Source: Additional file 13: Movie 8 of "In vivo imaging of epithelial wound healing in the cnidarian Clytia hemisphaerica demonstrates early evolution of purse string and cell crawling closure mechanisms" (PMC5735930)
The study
The authors wound the exumbrella (upper bell surface) of live, transparent 2–3 week old medusae, usually by gentle abrasion with a pulled glass pipette, relax them in tricaine and film the wounds. The surface is a single layer of flat, roughly hexagonal epithelial cells about 50 µm across, lying on a basement membrane, with mesoglea (jelly) beneath.

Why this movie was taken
In this wound the basement membrane is itself visibly torn in one area, exposing the mesoglea, while it is intact in another part of the wound (right-hand side). No drug treatment is mentioned. Single-panel DIC, no fluorescent markers. An opening text card says that ">" marks the edge of the torn basement membrane. Frames were taken every 12–13 s; the movie covers 32 min. Scale bar 50 µm.

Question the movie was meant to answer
How do the epithelial cells at the wound edge behave over time where the basement membrane is intact and where it is torn?

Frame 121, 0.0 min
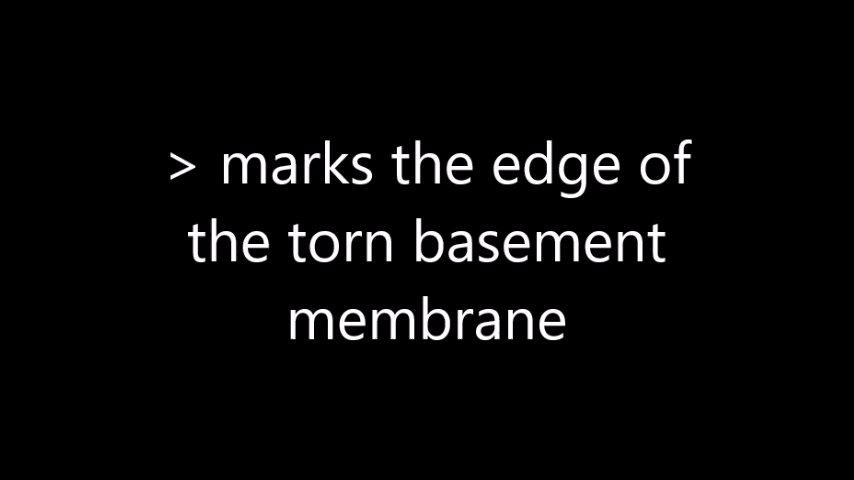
The exumbrella of a Clytia medusa is covered by one layer of flat epithelial cells, joined edge to edge and attached at their bases to a thin basement membrane, with the elastic, hydrated mesoglea beneath. The sheet seals the jelly from seawater, so a gap must be closed quickly. In other epithelia, cells at a wound margin close gaps in two main ways: they extend actin-driven lamellipodia that grip the matrix and crawl, pulling followers through cell–cell junctions, or they contract an actomyosin cable along the free edge like a purse string. Crawling needs a substrate that integrins or similar receptors can hold; a cable could in principle work across a gap without one.

This wound tests that dependence within one animal. Cells along the same margin face either intact basement membrane or a tear exposing mesoglea, so differences in protrusion or advance can be compared side by side. If adhesion to basement membrane is required, cells should probably stall or detour at the torn edge, marked ">".

The opening frame is only the text card, so it shows no tissue; the state of the cells, the wound margin and the tear cannot yet be judged.

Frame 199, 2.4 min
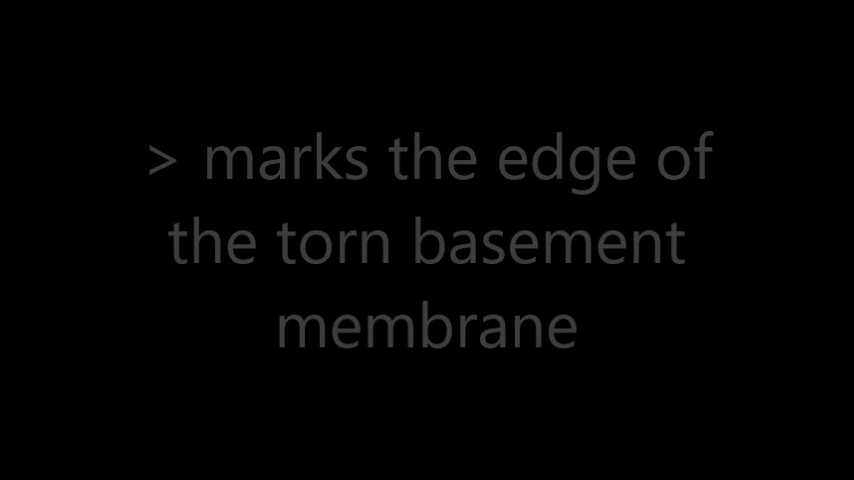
The epithelium has still not come into view: the text card is only fading out, so nothing can be said yet about the margin cells, their protrusions or the torn basement membrane. Because these minutes are counted from the frame number and the card takes up the first of them, they are not a period of healing, and the cells' real starting state will be whatever the first tissue frame shows. Some of the wound response may already be under way by then, since the animal had to be wounded and mounted before filming. In other epithelia, margin cells can begin to extend lamellipodia within minutes of injury, so an already ruffled edge in that first frame would not tell us when crawling started. The comparison between cells on intact membrane and cells at the tear therefore remains untested.

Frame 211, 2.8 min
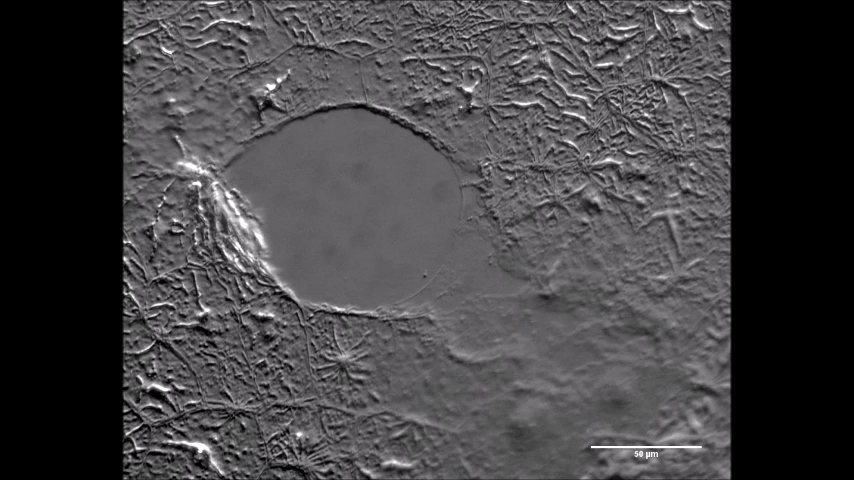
The sheet is now visible, broken by a smooth, featureless oval roughly 110 by 90 µm, about two cell diameters across, which is probably bare mesoglea where the basement membrane has torn away. Along most of its upper, lower and left margins, the epithelium ends right at the opening in a sharp, smoothly curved rim. At the left, it is heaped into dense folds, probably cells and torn membrane crumpled together by the pipette or by recoil.

On the right, a fine arc continues the oval's outline while the textured cell layer ends farther back, leaving a smoother strip between them. The arc is probably the membrane's torn edge and the strip intact membrane, either still bare or already covered by thin lamellipodia; the ">" marker is not shown yet to settle this.

The rounded rim suggests tension, but elastic recoil could produce it as well as an actomyosin cable. This is the movie's real starting state; a single tissue frame cannot show whether any cells are advancing.

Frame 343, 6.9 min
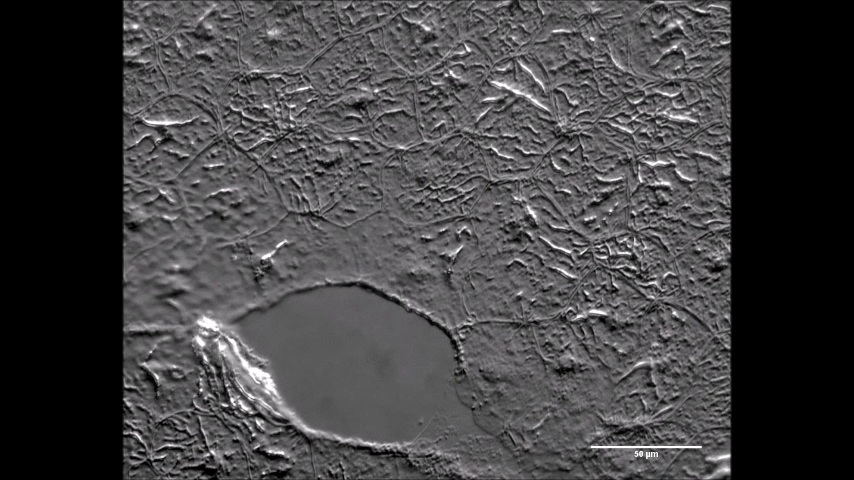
The cells facing intact basement membrane are crawling across it. The ">" marks confirm that the fine arc is the membrane's torn edge and the strip behind it is membrane. At the upper part of this strip, the cell front covered roughly 10 µm and met the tear by about 5 min. Farther down, a thin, smooth-edged lobe runs ahead of the granular cell body by 6.5–6.9 min, as a lamellipodium would. The front gains on a spot near the torn edge at about 3 µm/min, so this is advance over the membrane and not the drift of the whole field. By 6.9 min a beaded rim runs along the upper tear, and only the lower wedge of the strip remains bare. The cells that reached the tear have not spread onto mesoglea, as expected if they need membrane to grip.

The opening itself narrowed from about 92 to 74 µm between its upper and lower rims, fastest at the start, while its long axis barely changed. The upper rim kept its distance from nearby cell borders, so sheet and rim moved in together. That slowing suits elastic recoil of the stretched sheet and mesoglea at least as well as contraction of the edge.

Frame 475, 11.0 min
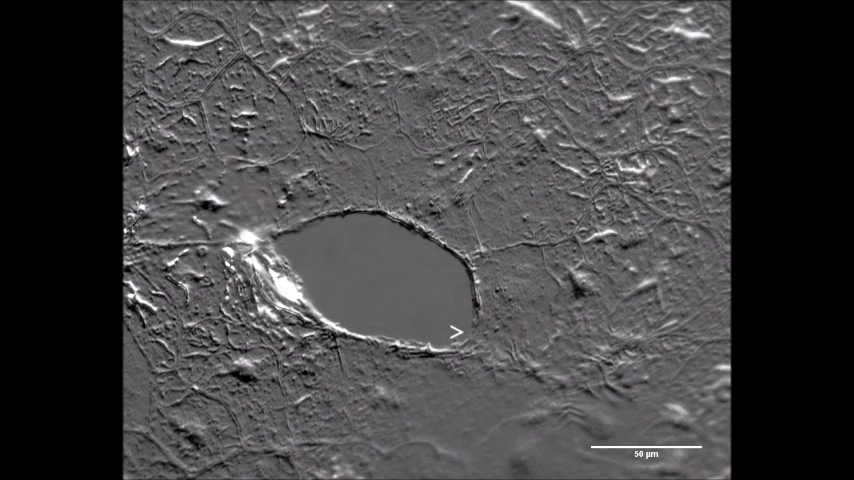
The crawling phase over intact membrane is nearly finished, and cells now line almost the whole tear. A thin-edged lobe led one front down the remaining wedge of membrane while a ruffled front came up from the other side, narrowing it progressively until only a trace was left by the ">" at 11.0 min. Where the cells reached the tear, the epithelial edge has lined up with the torn edge.

Cells on the tear can still protrude, but the protrusions do not hold. Along the lower rim, thin transparent folds rise over the mesoglea from about 8.4 min. The largest reached roughly 3 µm beyond the rim at 9.9 min and was gone by 10.4 min. They are probably short-lived lamellipodial ruffles, although a loose flap of membrane could look similar. In other Clytia wounds, lamellipodia retract rapidly when they lack basement membrane (PMC13329811).

The tear kept shrinking, from about 74 to 59 µm across and from roughly 108 to 100 µm in length, but more and more slowly. Cells above the upper rim moved in with it rather than stretching over the gap, and the left-hand folds became shorter and more crowded. Edge contraction is possible, but the steady slowing also fits recoil; unlabelled DIC cannot reveal a cable.

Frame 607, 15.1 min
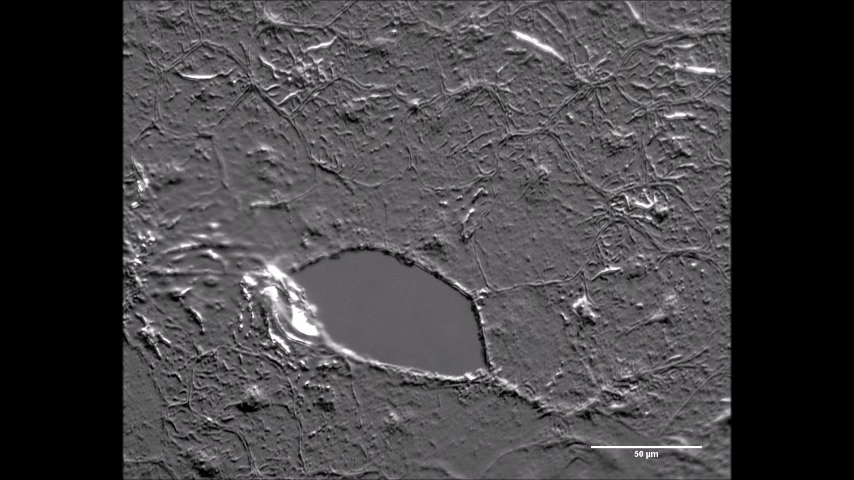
The epithelium has finished covering the exposed basement membrane, and the tear has nearly stopped closing. The last trace of bare strip disappeared by about 12.3 min. The two fronts that crossed it now meet along a distinct ruffled line running outward from the tear's corner, probably a new cell–cell contact, although DIC cannot show whether junctions have formed.

The gap was still narrowing by about 3 µm/min until then, reaching about 54 µm across, but from about 12.5 to 15.1 min it lost only about a micrometre more and its long axis stayed near 100 µm. An inward movement that fades to near zero is what spent elastic recoil would do, so the earlier shrinkage need not have been contraction. Small, thin folds still appear along the lower rim and vanish within a minute or so, without advancing over the mesoglea.

The newly completed right-hand margin straightened between two corners, one at an older cell border and the other at the new seam. Straight segments pinned at borders suggest that each cell's free edge carries tension even while the gap holds its size.

Left of the heaped folds, straight wrinkles became prominent from about 13 min, during this pause. They run between the folds and a second cluster of folds farther from the wound, so a separate pull there may contribute.

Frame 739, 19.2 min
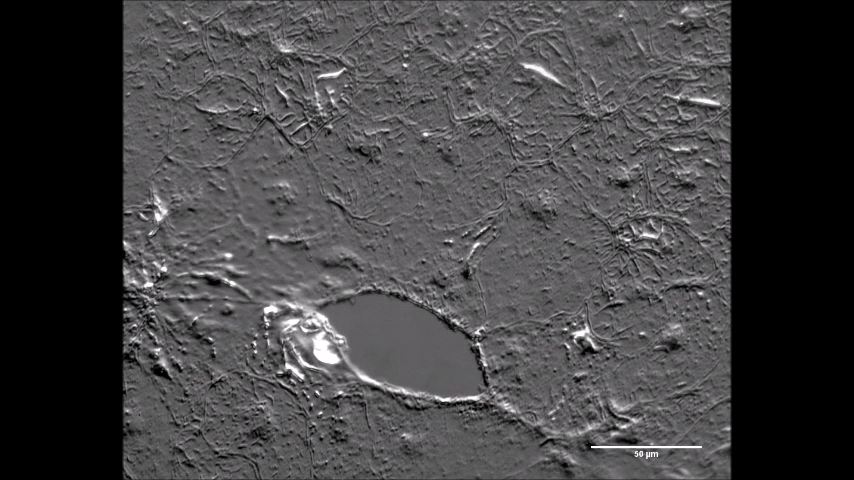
The tear has started closing again. After holding nearly still, the rim begins to shorten at about 15.7 min, roughly three minutes after the last bare membrane was covered, and keeps going. The opening shrank from about 98 to 83 µm on the long axis and from roughly 53 to 45 µm across. Passive recoil decays and does not restart, so this favours active contraction, probably actomyosin. In other Clytia wounds, an actin cable surrounds the gap while lamellipodia advance, but contracts little until they have covered the exposed membrane (PMC13329811). The timing here fits that sequence, although no cable is visible.

On the completed right-hand margin, one cell's free edge shortened from about 32 to 24 µm between its two corners, as expected if each cell contracts its own share of the rim. The heaped folds at the other end moved inward and became rounder and more compact. Epithelium beyond them shifted several micrometres toward the wound relative to cells on the far side, so the pull probably spreads across neighbouring cells. Straight wrinkles there run between the opening's tip and the second fold cluster.

Thin folds still rise along the lower rim for a minute or two, reaching a few micrometres over the mesoglea, then disappear. None carries the margin forward.

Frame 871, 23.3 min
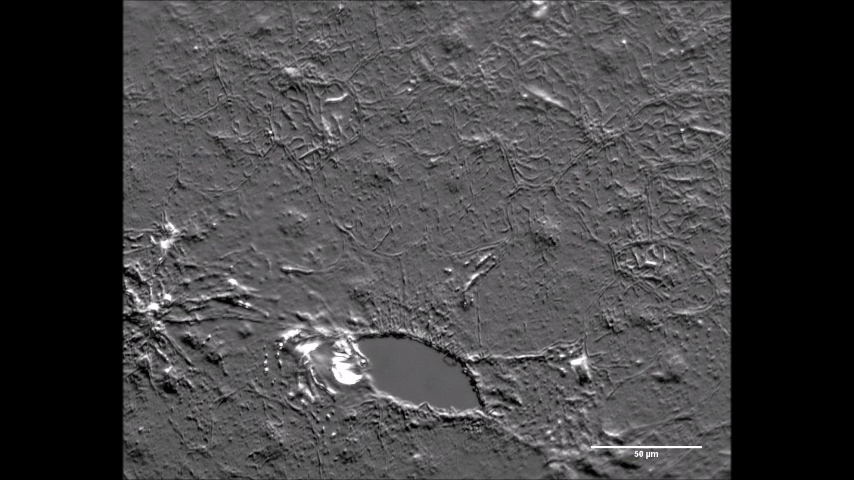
The cells are still drawing the tear closed at an undiminished pace. Its long axis fell from about 83 to 67 µm, as large a drop as in the previous interval, and its width from roughly 45 to the mid-30s. Sustained shortening again favours active contraction over decaying recoil.

The surrounding epithelium now shows the strain. Behind the upper rim, the nearest cell borders lie several micrometres farther from the edge than before, so these cells are probably stretching as the rim moves in. Fine wrinkles perpendicular to that rim become clear by 23.3 min, as expected where a shortening edge gathers the sheet, although a focus shift may sharpen them. From the upper right-hand corner, a straight ridge now runs outward, probably along a cell border under tension.

The right-hand free edge stayed near 24 µm, so shortening is not uniform: the folded end and the long margins contributed most. Near the upper right-hand corner, a small thin-walled loop has pushed about 4 µm over the mesoglea by 23.1–23.3 min. It is probably a brief ruffle or bleb, and is too small and isolated to account for the closure.

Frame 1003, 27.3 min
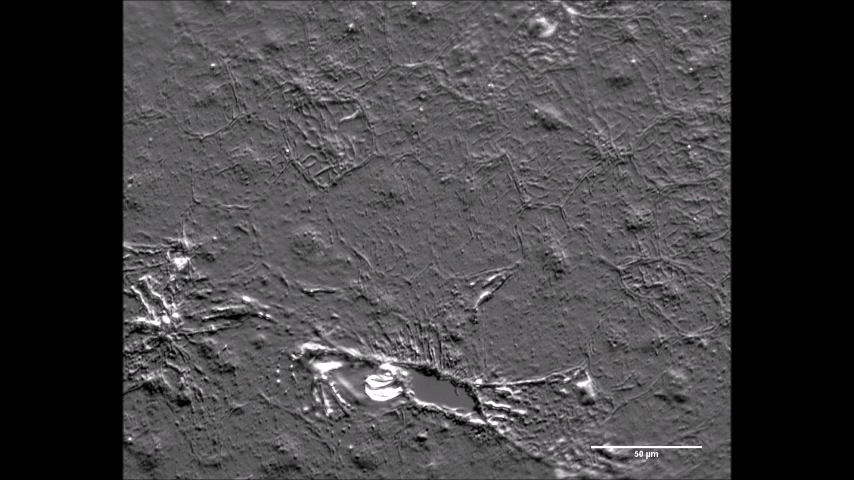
The cells' edges are converging faster than before. The tear's long axis fell from about 67 to 37 µm and its width from the mid-30s to about 17 µm, so the rim shortened more than in the previous interval. The area closed per minute did not rise, however, because less rim remained to do the closing. Faster edge movement argues further against decaying recoil. It is what a contractile edge could produce, since a given line tension pulls inward harder as curvature tightens, although cells closing non-adherent gaps in culture also seem to build up tension in the surrounding sheet (PMC4309897).

Much of the lengthwise loss comes from the folded end: its compact inner clump advanced roughly 12 µm toward the opposite margin while the outer folds moved much less, leaving a smoother zone between them. Cells or membrane there are probably being stretched, and the clump may overhang part of the gap.

The right-hand free edge resumed shortening, from about 24 to 18 µm. Wrinkles behind the upper rim deepened, and new ridges run outward from the right margin, as expected when contracting edges gather the sheet. The rim looks serrated, probably from this puckering. The loop near the upper right-hand corner was drawn back into the rim by about 24 min, and only tiny spikes appear after it, so protrusion still gains no hold on mesoglea.

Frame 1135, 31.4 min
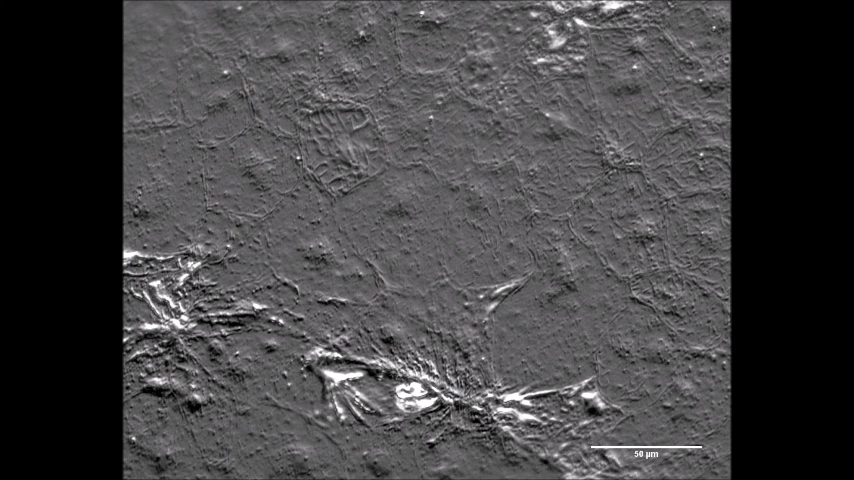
The cells have closed the tear. The upper and lower margins drew together into a slit by 29.4 min, a small remnant remained at 30.1 min, and no exposed mesoglea is visible by 30.8 min. The folded clump moved several micrometres toward the opposite corner, shortening the gap lengthwise, and may hide any residual opening beneath it.

A puckered seam remains, with wrinkles radiating into cells on both sides. Shortening the rim has gathered the sheet, and the wrinkles' persistence at 31.4 min suggests strain has not yet relaxed. DIC cannot show whether cells have formed junctions or the membrane has rejoined beneath them.

Across the movie, cells crossed intact membrane until they met the tear, paused, then closed it without any lasting spread over mesoglea; the few small protrusions there were withdrawn. This fits substrate-dependent crawling followed by edge contraction, probably by an actomyosin cable. The restart after the pause is the strongest evidence against recoil alone. In other Clytia wounds, blebbistatin leaves lamellipodia intact but abolishes contraction (PMC13329811); the same test, actin labelling or laser cutting would be needed for this kind of wound.

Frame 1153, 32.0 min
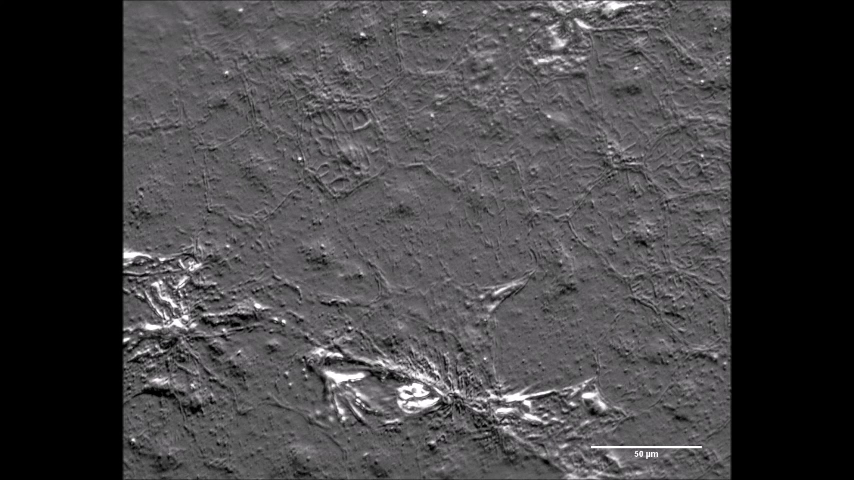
The cells hold the tear shut and appear to be gathering the seam slightly further. The puckered line at closure has become more compact and star-like by 32.0 min, with wrinkles from cells on both sides converging more clearly on one point beside the folded clump. Contractile tension probably persists after the free edges meet, drawing the last of the rim together, although a small focus change could also sharpen this pattern. After allowing for field drift, the clump barely moves, so the rapid lengthwise closure is over.

No gap reopens and the wrinkles do not relax, so the closure withstands the remaining strain over this half minute. That would fit margin cells having begun to adhere to one another, but DIC shows neither new junctions nor membrane repair beneath the seam. The surrounding cell borders keep their arrangement, so there is no visible sign of cells rearranging to relieve the strain before the movie ends.

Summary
The exumbrellar epithelium is a single cell layer on basement membrane, and it closed this wound in two ways, according to what its edge cells faced. When tissue appeared at 2.8 min, a tear about 110 by 90 µm exposed mesoglea, with a strip of bare, intact membrane on the right. Cells crawled over the strip at about 3 µm/min behind thin lamellipodium-like lobes, reached part of the tear by about 5 min and covered the last membrane by about 12.3 min.

Meanwhile the tear narrowed, but ever more slowly, and nearly stopped from about 12.5 to 15.5 min. At about 15.7 min its rim began to shorten again. The long axis fell from about 98 µm at 15.1 min to 37 µm at 27.3 min, and no mesoglea was visible by 30.8 min. This restart favours active contraction, probably actomyosin, over recoil for the second phase. Wrinkles gathered around the seam and persisted to 32.0 min, so the sheet probably remained strained.

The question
The movie answers this clearly for behaviour, but only partly for mechanism. Where membrane is intact, edge cells crawl over it until they meet the tear (2.8–12.3 min; a thin leading lobe is visible at 6.9 min). Where it is torn, they raise only small folds or loops, up to about 4 µm, that are withdrawn within a minute or two (9.9 and 23.3 min). Their margin becomes straight between corners (15.1 min), then shortens and puckers (27.3 min) until the gap shuts (30.8 min). This fits crawling on membrane and purse-string closure where it is missing, as later Clytia work also reports (PMC13329811). However, DIC shows no actin cable, and this is one wound without a perturbation.

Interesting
1. Contraction seems to wait. The tear almost held its size for about three minutes after the last membrane was covered, then closed steadily. In other Clytia wounds the cable is present during crawling but contracts little until no membrane is left to cover (PMC13329811). I am sure of the pause, less sure that covering the membrane is its cause. The earlier, slowing shrinkage may be recoil. Live actin and myosin labelling, with laser cuts to the rim before, during and after the pause, would test it.

2. Surface wrinkles on cells far above the wound are dense at 6.9 min and sparse by 27.3 min. Between 15.1 and 27.3 min the sheet there lengthened by about 4% toward the gap and shortened by about 6% crosswise, so cells may be giving up slack surface as they are pulled. Confidence is low, because focus and the part of the sheet in view both changed. Membrane-labelled z-stacks of wounded and unwounded animals would distinguish these.

3. A second star of wrinkles, left of the folds at 27.3 and 32.0 min, resembles the final seam. Its straight wrinkles appeared from about 13 min and it tightened by about 20 min, so it was still forming during the movie. It could be another small wound contracting just then or a separate strain focus. This is a guess; a wider field with actin and basement-membrane labels would decide.

